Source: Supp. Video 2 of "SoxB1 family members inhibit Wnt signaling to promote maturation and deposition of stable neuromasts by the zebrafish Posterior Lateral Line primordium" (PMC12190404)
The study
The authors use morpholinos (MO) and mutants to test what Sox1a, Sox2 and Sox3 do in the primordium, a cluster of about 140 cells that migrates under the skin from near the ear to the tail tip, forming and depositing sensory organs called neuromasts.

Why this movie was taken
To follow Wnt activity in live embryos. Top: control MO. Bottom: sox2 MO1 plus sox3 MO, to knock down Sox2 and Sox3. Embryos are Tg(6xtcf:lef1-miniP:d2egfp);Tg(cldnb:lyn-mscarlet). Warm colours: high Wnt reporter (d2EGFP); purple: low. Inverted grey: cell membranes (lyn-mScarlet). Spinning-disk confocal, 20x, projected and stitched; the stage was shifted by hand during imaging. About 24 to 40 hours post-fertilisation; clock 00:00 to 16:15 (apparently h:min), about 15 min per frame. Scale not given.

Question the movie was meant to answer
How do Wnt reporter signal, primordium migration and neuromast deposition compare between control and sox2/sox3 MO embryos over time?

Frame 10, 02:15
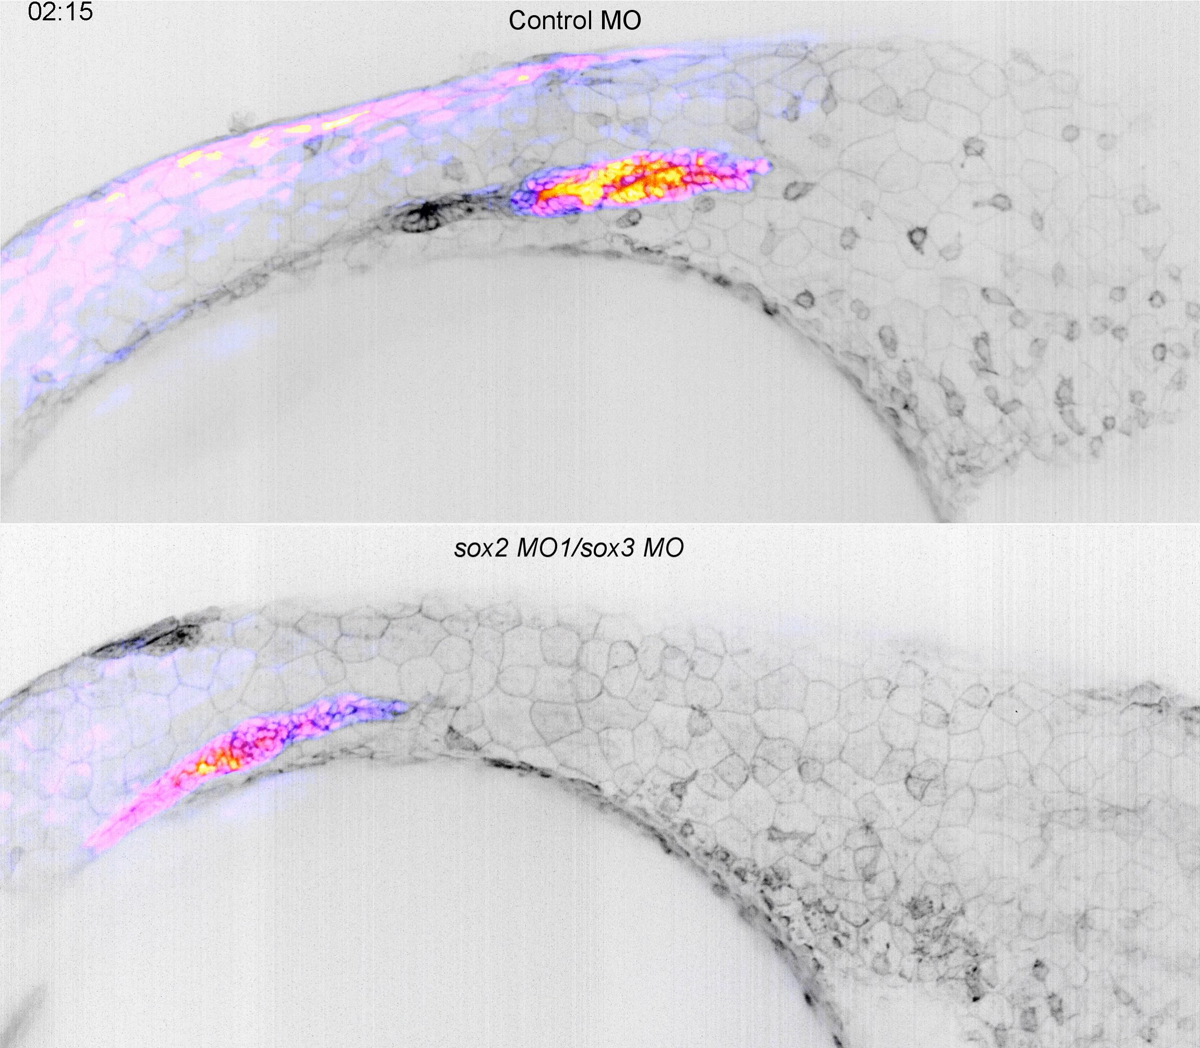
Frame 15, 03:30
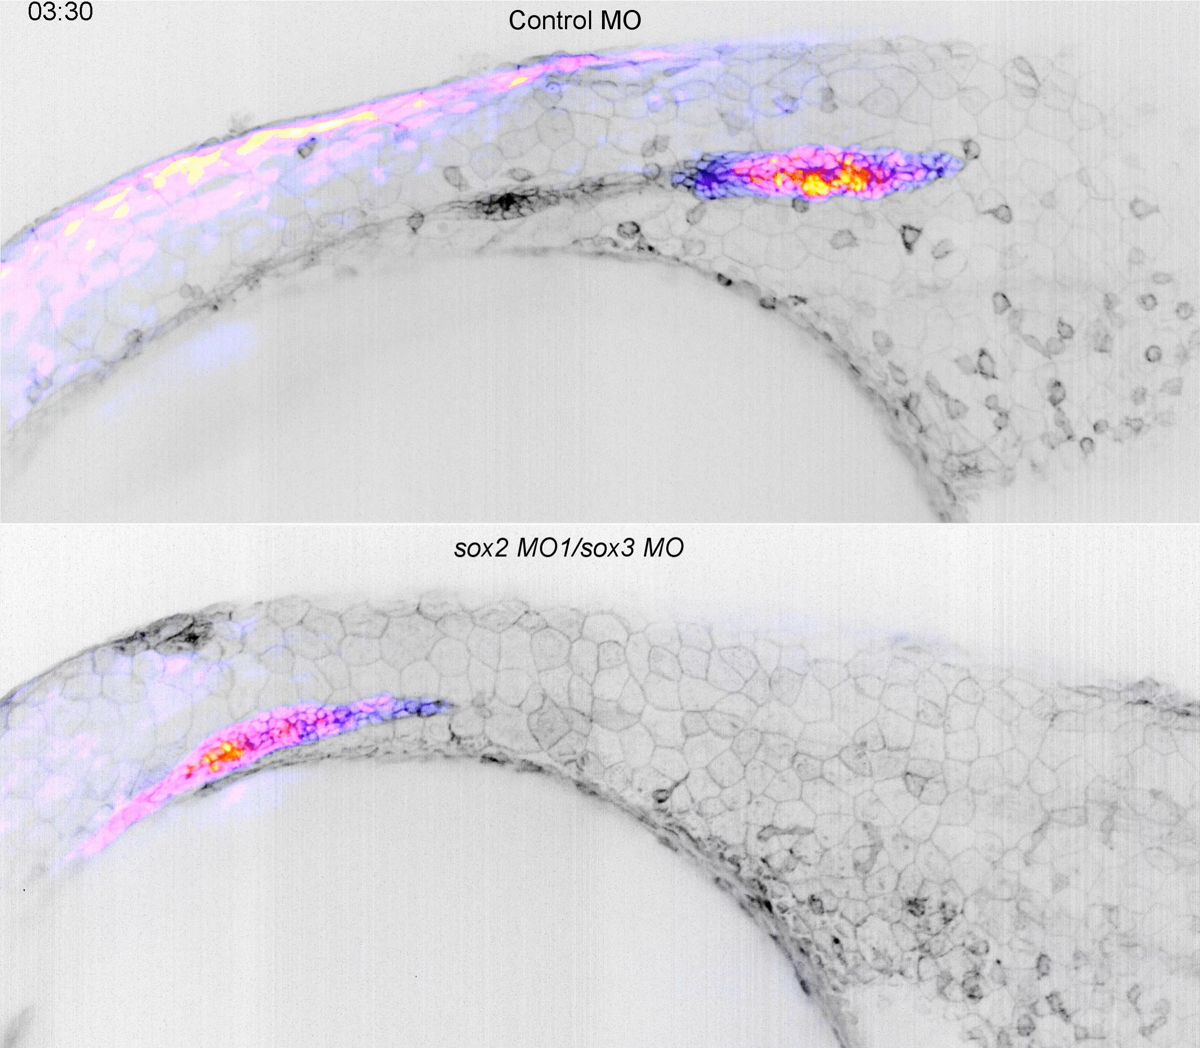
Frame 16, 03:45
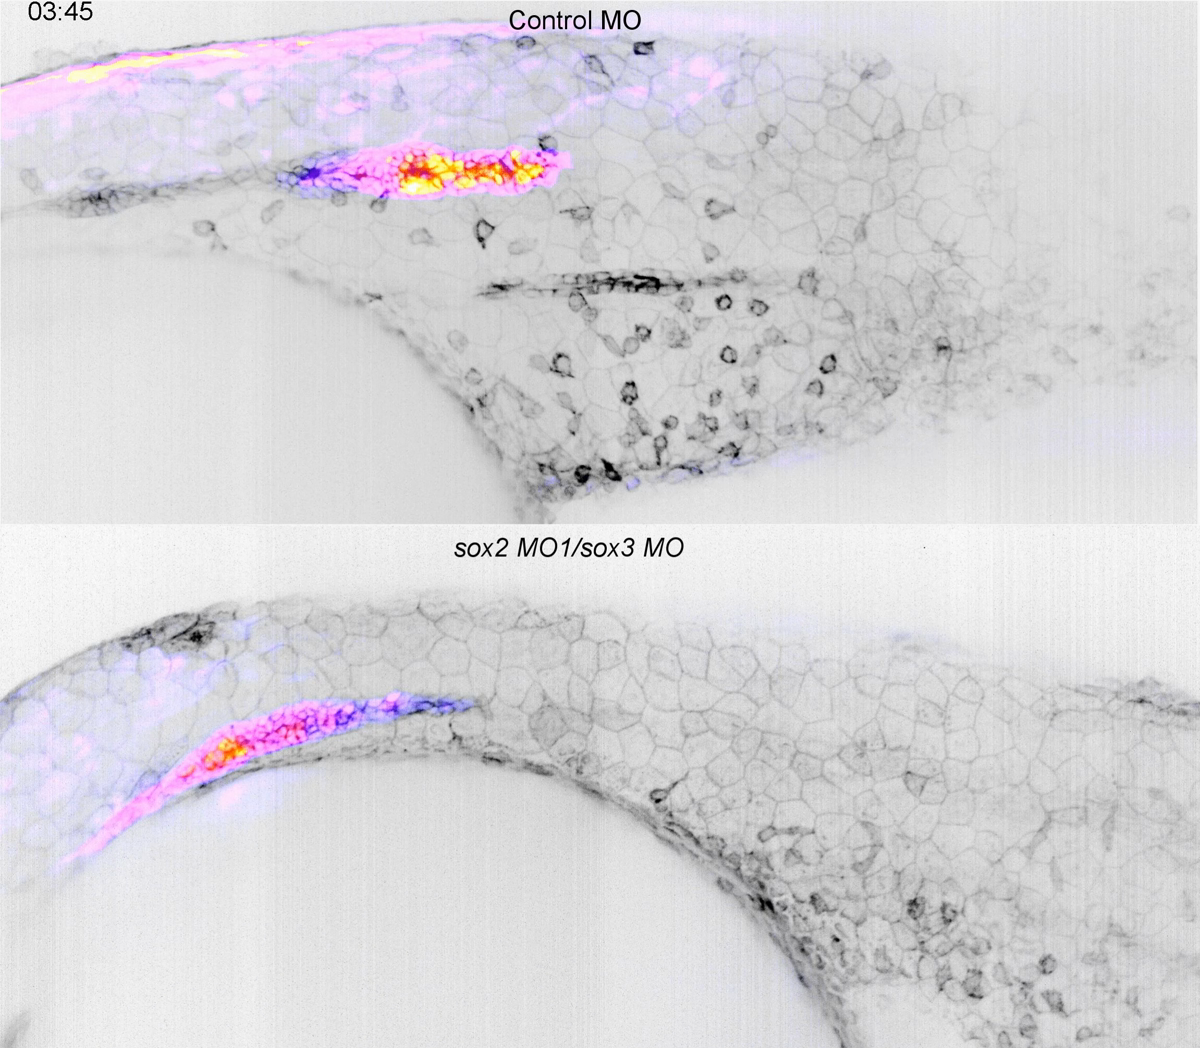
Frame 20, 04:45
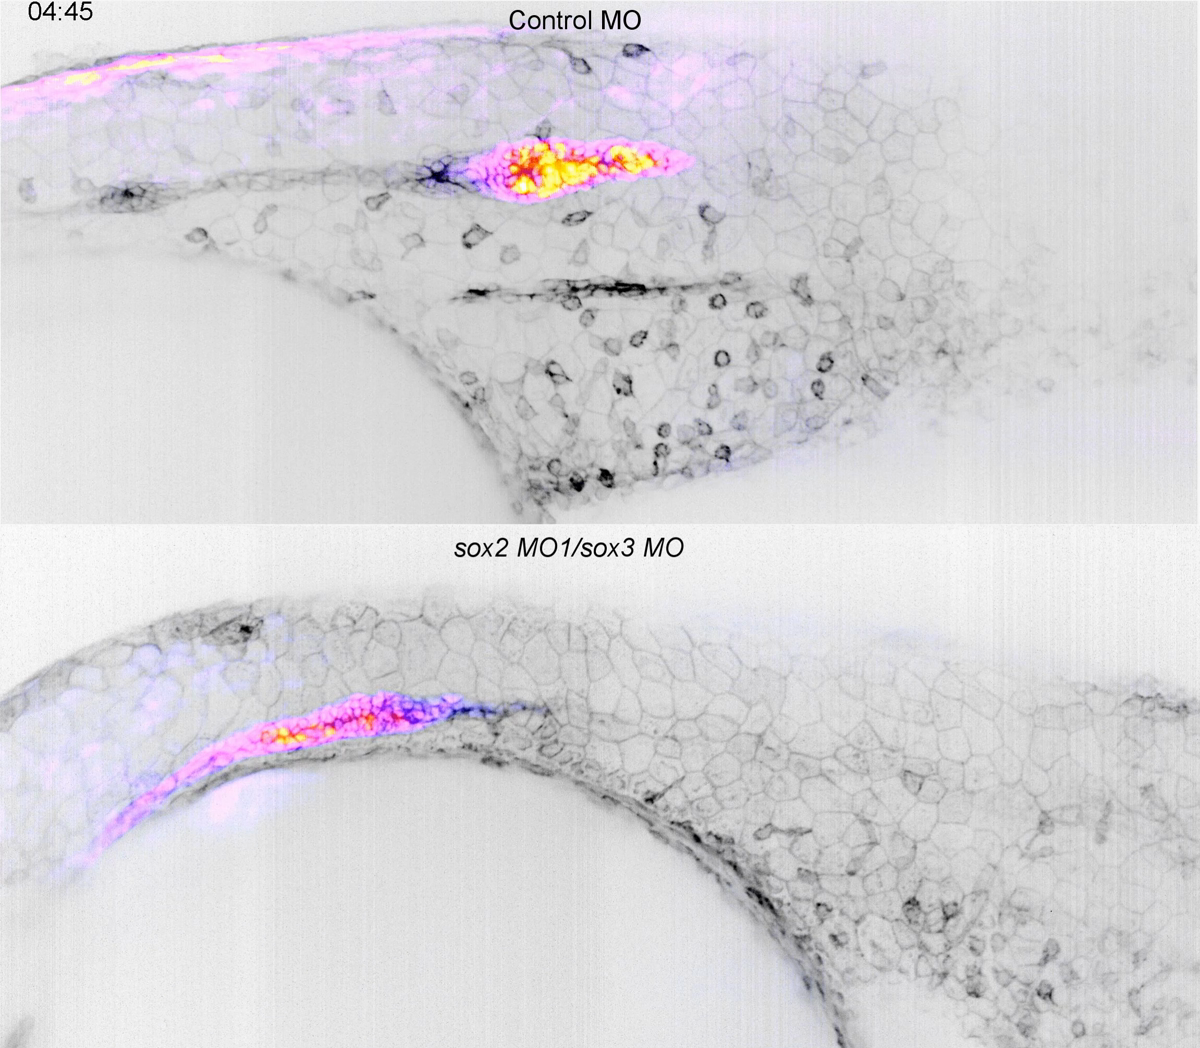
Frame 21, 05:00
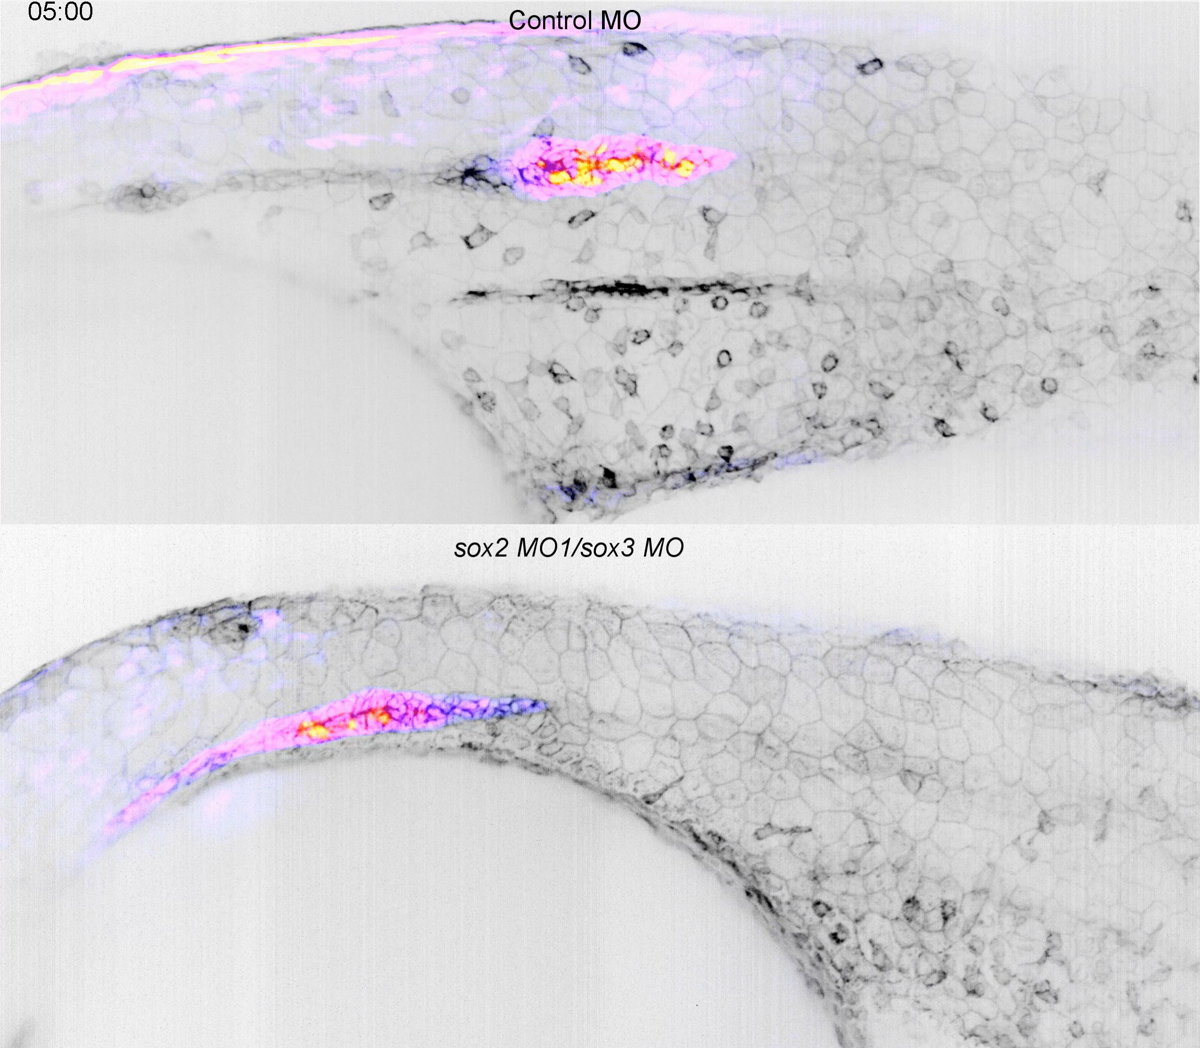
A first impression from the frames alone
Front-low Wnt-reporter pattern reverses to front-high late in the knockdown. Seen: leading cells are reporter-poor from 02:15 to about 11:00, with the peak in the middle or rear. By 13:00 the front half is strongest and the rear is fading. Inference: reporter-bearing followers may move into the front and become the new leading zone, or Wnt may switch on in the original leaders. The first would mean that progenitor identity is replaced rather than recovered. Fading morpholino, delay and toxicity remain possible.

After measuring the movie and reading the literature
Delayed front-high Wnt reporter pattern in one knockdown
In the one filmed fish embryo with Sox2 and Sox3 knocked down, the migrating sensory-organ cell cluster had a dim front and bright middle in its Wnt reporter for most of the movie, and became front-bright only after about 13 hours; which cells made the new front could not be determined.

What cannot be shown comes first: this is one knockdown embryo and one event, no other opened movie can test the reversal, and single cells cannot be followed at 15-minute intervals. Whether the leading cells are replaced or recover is untested.

A migrating lateral line primordium normally has its strongest Wnt activity at the front. In this Sox2/Sox3 knockdown the order is different for hours. I separated reporter from membrane in the composite colours and validated this against a sister movie with unmixed channels. From 02:15 to 09:30, front reporter relative to middle, divided by membrane, had a median of 0.39, against 1.08 in the control. Membranes at the dim front were bright, so depth does not explain it. Part of the start coincides with an imaging step at frame 9, and the control front itself changes at a stage move, by much less.

The reversal is seen. The zone just behind the tip was dimmer than the next zone in 26 of 26 frames from 28 to 53, brighter in 5 of 5 frames from 54 to 58, and about level in frames 59-60 as the tip left the field. No stage step occurs after frame 30. The rear fades at the same time. The front also brightened briefly when the tip stalled at frames 36-37, so compaction contributes, but the late level is higher.

Before the reversal, between 11:30 and 12:45, the tip ran forward as a thin chain with pale membranes. Of two bright foci followed from 11:15, neither overtook the tip; both fell back during the run, and a separate focus appeared ahead of them at 13:00. This favours a late rise near the tip. Against it, the second old focus later moved to within about 55-60 px of the tip, nearer than before, and it passed the membrane-dense edge. Some of the brighter front is therefore an older bright group catching up, and local exchange is not excluded. Wholesale takeover by the old peak is disfavoured.

The source paper's Fig. 4Q shows the dim front, and lef1 in Figs 4F and 5B looks mid-high by eye, but the text read speaks only of rearward expansion with late, slow migration. It cites earlier work in which migration polarises Wnt to the front. Delayed polarisation is the natural reading, at about 50%. No paper found describes the reversal. What is left as new is modest: its timing and its link to a newly extended tip, in one embryo. Photoconverting leaders in stable double mutants would decide.

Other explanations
1) Followers move into the front and form a new leading zone (about 25%). For: the membrane-dense edge stays near 935-950 px in frames 46-52 while the focus at 880 passes it to 1004; that focus later lies nearer the tip than before; a pale chain emerges from the tip. Against: 0 of 2 old foci overtook the tip and a separate focus appeared ahead of them; the dense-to-pale change can equally be rosette reorganisation. Not excluded.
2) Depth, projection, compaction or display effect as main cause (about 10%). For: SD projection and simple-ratio bleach correction; control front changes at a stage move; frame 9 step; compaction raises front signal at frames 36-37. Against: about 2.5-fold normalised gap from the control; no stage step after frame 30; the late front exceeds the compaction level.
3) Morpholino toxicity, fading knockdown or general delay as a sufficient cause (about 15%). For: late, slow migration; one morphant. Against: lef1 in the double mutants of Fig. 4F and 4H looks mid-high or flat with a weaker narrow front (by eye, single images). This supports the dim front only; nothing in mutants bears on the reversal.

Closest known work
Nearest opened: PMC12190404 (source): dim morphant front visible in Fig. 4Q (and 4F, 5B); text describes trailing expansion, delayed migration and cites Neelathi et al. 2018 for migration-dependent polarisation of Wnt to the front. Left as new: the duration of the dim front and its late reversal at a newly extended tip, in one embryo. Neelathi 2018 was not found and not read.
PMC4596637 (opened, passages): Amotl2a loss expands lef1 in the primordium; Wnt maintains leading-region progenitors. No such switch in the passages read.
PMC7688310 (opened, passages): a stalled primordium restretches its leading cells as migration resumes under healed skin. Similar tip restretching; no Wnt reporter in the passages read.
PMC5393887, PMC12190344 (search openings only, not opened).
Checks returned no paper whose opening describes this reversal; the search covers only openly licensed text.

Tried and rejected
Simple tint masks failed in several control and early morphant frames; re-segmented on a lower-bound decode. Point decoding is biased to bright pixels where membrane is pale, so bounds were used. Registration failed on a library argument, rerun as a check. Decoded montage miscropped for frames 30-44, not used. Dense-edge values before frame 46 and at frames 54-55 fall on the tip or a dark skin cell and were not used. Tip position is reporter-based, so reporter-negative leaders (media-2 frame 13) are missed; this makes front-low conservative. My first draft said the old foci only fell back; rechecking a check showed the second one caught up by frame 56, so probabilities were lowered.

